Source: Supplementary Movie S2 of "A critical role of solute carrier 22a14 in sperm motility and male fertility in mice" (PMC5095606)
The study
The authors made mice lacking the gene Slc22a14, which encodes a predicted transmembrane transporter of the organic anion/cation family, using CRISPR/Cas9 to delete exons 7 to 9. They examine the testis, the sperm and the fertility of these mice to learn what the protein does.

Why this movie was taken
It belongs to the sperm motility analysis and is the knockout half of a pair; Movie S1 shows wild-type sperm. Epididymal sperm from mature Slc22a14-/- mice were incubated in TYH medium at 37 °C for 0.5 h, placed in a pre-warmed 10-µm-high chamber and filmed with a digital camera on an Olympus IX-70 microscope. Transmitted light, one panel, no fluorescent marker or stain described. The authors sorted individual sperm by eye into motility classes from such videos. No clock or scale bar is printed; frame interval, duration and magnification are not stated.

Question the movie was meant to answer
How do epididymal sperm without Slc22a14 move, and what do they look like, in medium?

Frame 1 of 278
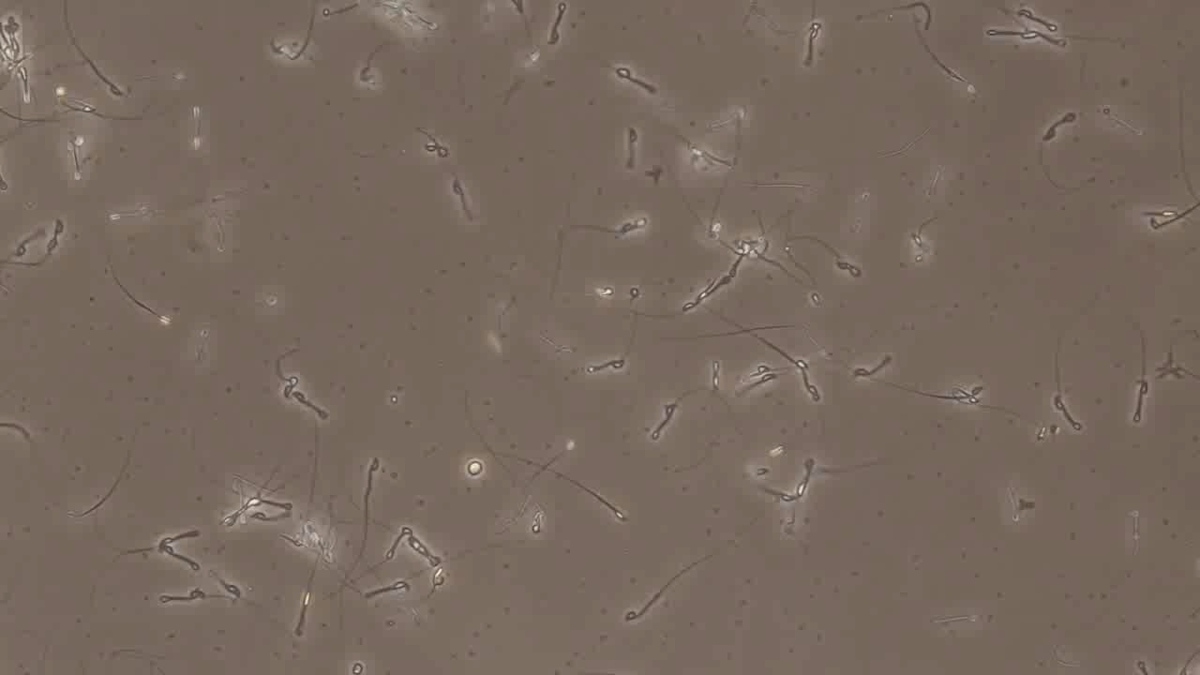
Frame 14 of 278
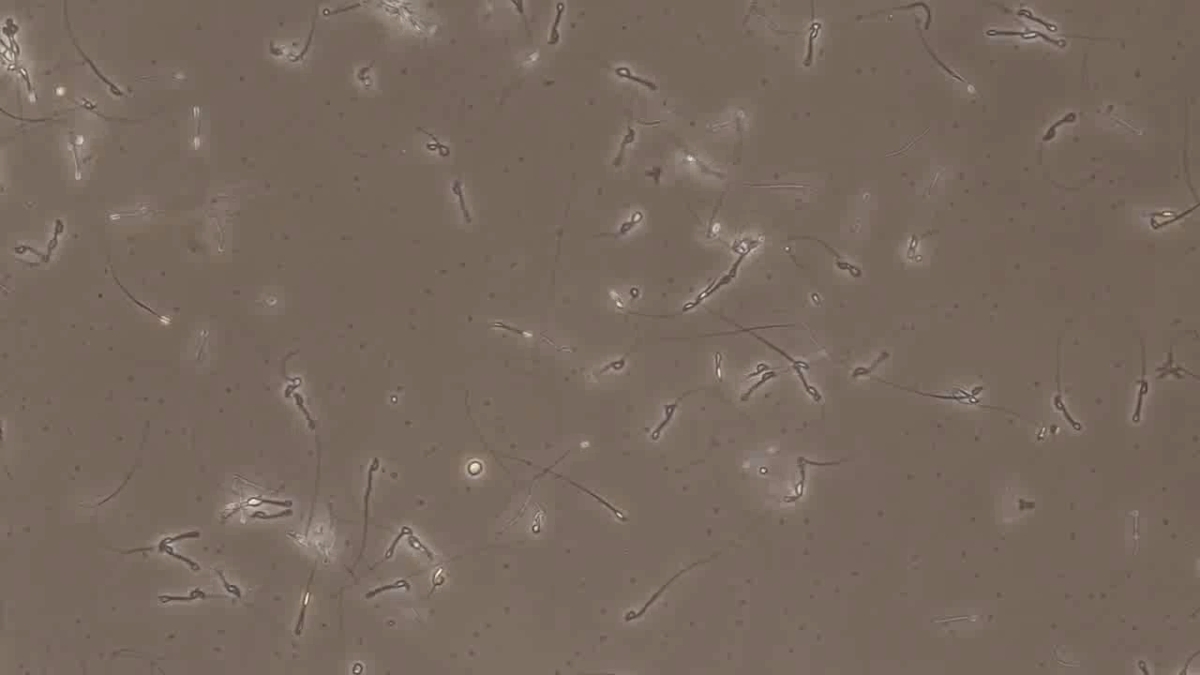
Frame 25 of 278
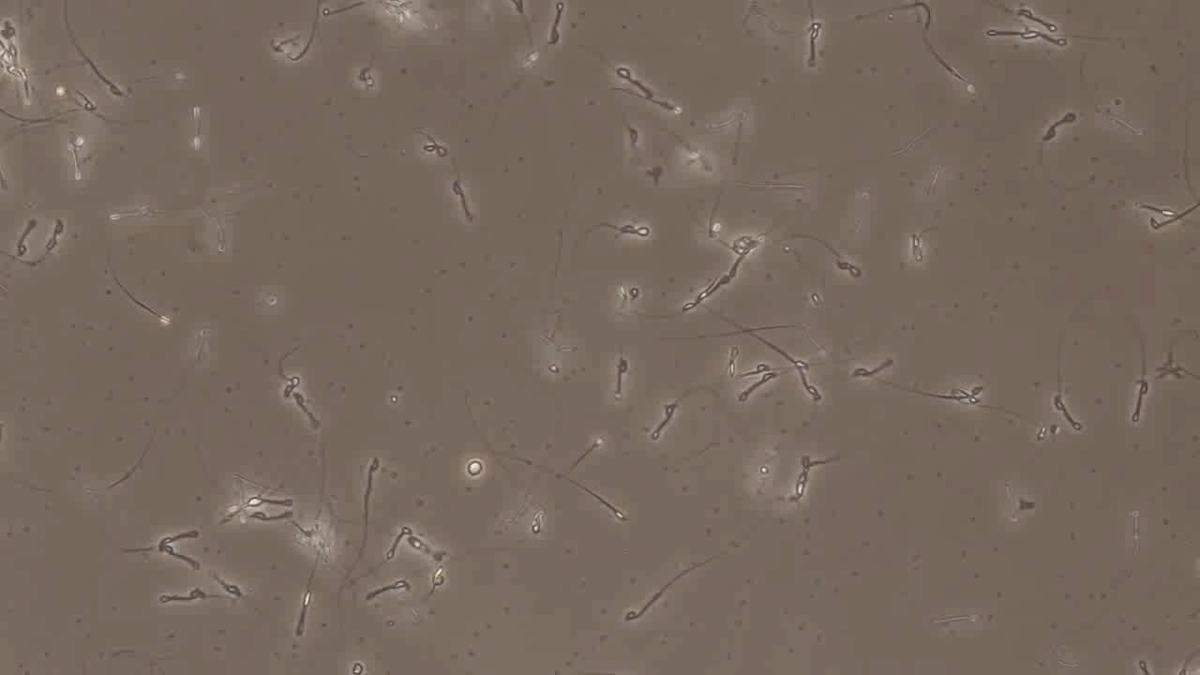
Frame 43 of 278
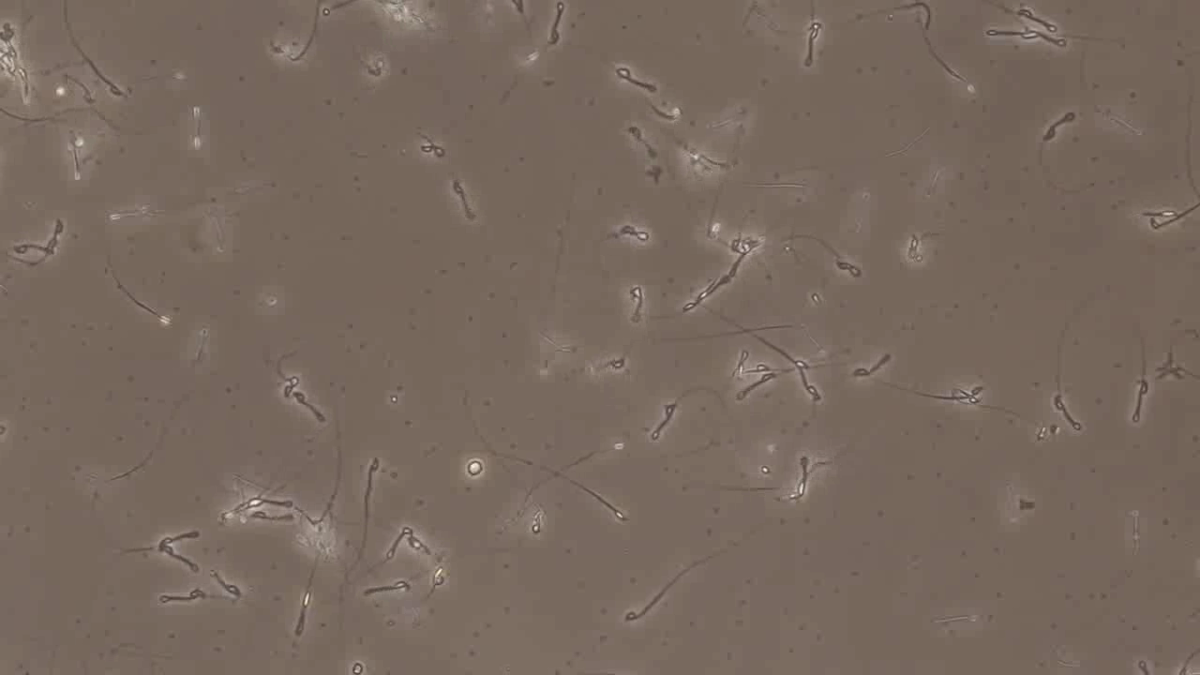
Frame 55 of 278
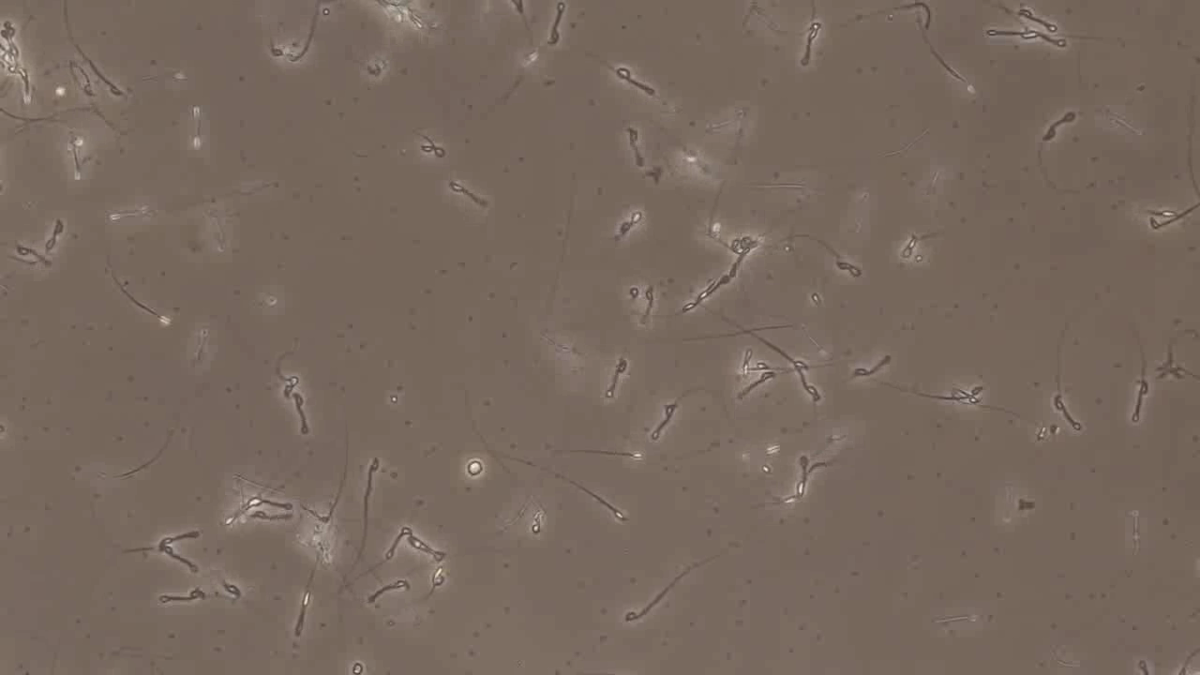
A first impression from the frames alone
Near end-on rods are hard to reconcile with a 10-µm-high chamber. Frames: the tumbling sperm repeatedly shortens to little more than its knob plus an out-of-focus haze (e.g. 48, 103, 208, 278), then regains full rod length. Established knowledge: a mouse sperm midpiece is about 20 µm long, with the head adding several more. Inference: if the rod is a straight midpiece plus head, a 10-µm gap allows only a shallow tilt and slight foreshortening, so it could not stand on end. Either the midpiece bends or curls strongly during the cycle, the rod is shorter than a normal midpiece, or the local depth is greater than stated. The first two would change the notes' 'rigid rod tumbling' reading into active midpiece bending or a shortened midpiece.

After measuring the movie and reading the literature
"End-on" sperm rods are blurred side-to-side swings
A folded knockout mouse sperm that seems to stand on end in a very thin chamber is really swinging quickly from side to side about its stuck head, so its rod smears out for a frame or two and comes back at full length.

Depth cannot be measured from this movie: there is no z-stack, exposure time or frame rate. What can be tested is whether the rod really shortens.

Most sperm lacking Slc22a14 have hairpin tails. The knobbed rods are a head plus midpiece, the knob being the loop (Figs 4b, 7b-d). The first reader saw one rod shrink to a spot and argued that a 20-um midpiece cannot stand on end in 10 um. The geometry is right, but the rod does not appear to stand on end.

Frame by frame, a stuck head carries a rod that swings in the image plane with a period near 8.8 frames. It holds its length in 155 of 156 sharp frames, with a median of 37.5 px. The rod is lost in 39 episodes of one or two frames. In all 38 with sharp rods on both sides, it returns more than 30 degrees away, against a median of 6 degrees between consecutive sharp frames. The haze fills the swept sector to 41 px, full rod length, but only 15 px on the other side. Smearing the neighbouring sharp rods predicts the haze better than a simple head-only halo in 43 of 43 frames.

Some results are weaker or contrary. The strong contrast-speed correlation (-0.88) uses the same pixels for both quantities. With speed taken only from neighbouring sharp frames, vanish frames are still faster, 24 against 15.8 degrees per frame, but the ranges overlap. Length readings fall below 30 px in 8 of 43 partial and 31 of 46 vanish frames, where there is little or no rod to measure. A second rod agrees in 45 of 47 episodes; two show little rotation, and one lasts six frames. Knockout rods looked shorter than wild-type head-to-droplet segments, perhaps because the midpiece bends round the loop.

Slow rods are the control: neither a slow knockout rod nor one wild-type knobbed rod ever vanishes (0 of 278 and 0 of 275 frames).

So the motion and kept length are seen in one rod, and the angle jumps in two. Blur as the cause is inferred. Shallow tilt with defocus is not separated and may add to it; about 27 degrees fits within 10 um. What drives the swing is untested; the Odf4 knockout, with an immotile midpiece and motile principal piece, is the nearest precedent. The paper reports hairpins and weak motility but not this swing in the parts read. The finding is an imaging artefact of ordinary motion, of little interest.

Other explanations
(a) End-on rod in a deeper chamber, about 2% (main rod): predicts haze near the head and sharp short rods. Haze reaches 41 px; 1 of 156 sharp frames is short. Rod C's 3 runs at 30 deg or less leave it slightly more open there; C's lengths were not measured.
(b) Midpiece curling strongly each cycle, about 3%: same prediction and evidence; mild bending hidden in blurred frames is not excluded.
(c) Shortened midpiece, about 3% as the cause. Against my reading: thresholded single knockout rods are about 34-44 px and wild-type head-to-droplet segments about 46-50 px. Fig. 7b,c shows the midpiece running round the loop, so part of its length is folded away; the threshold also drops bright loops. Midpiece length was not measured, and a fixed length cannot explain frame-to-frame vanishing.
(d) Shallow tilt within 10 um with defocus: plausible contributor, not separable here.

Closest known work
Nearest: PMC9941515 (Odf4 knockout; passages opened). Same: hairpin tails filmed with head fixed, midpiece immotile, principal piece motile, midpiece about 22 um. Differs: other gene, no vanishing-rod blur in the passages read. Left as new: nothing biological; only the diagnosis of blur in this movie.
PMC5095606 (source; opened): same cells and hairpins, swing not analysed.
PMC10453820 (Ttc6; passages opened): same hairpin junction, no swing in those passages.
PMC8159377 (passages opened): planar beating of head-tethered mouse sperm; states a blur-free speed limit of 130 um/s at about 400 fps. No hairpins in those passages.
PMC10319328 (Cfap52; opened, no keyword match; abstract opening) and PMC7827751 (Cabs1; abstract opening only): tail defects.

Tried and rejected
Absolute-darkness rod detector: 3 sharp frames found, because the phase halo raises the baseline; replaced by local contrast.
Genotype comparison of rod length by threshold: knockout rods came out shorter, but loops and droplets bias it.
Two wild-type crops showed no swinging rod; two more were made in a check but not displayed, so they are not used.
Rod B (632,228) was viewed only and is not counted.
Cut-off choice matters a little: main-rod vanish frames number 46-50 or 44 with different sampling, still 39 runs.

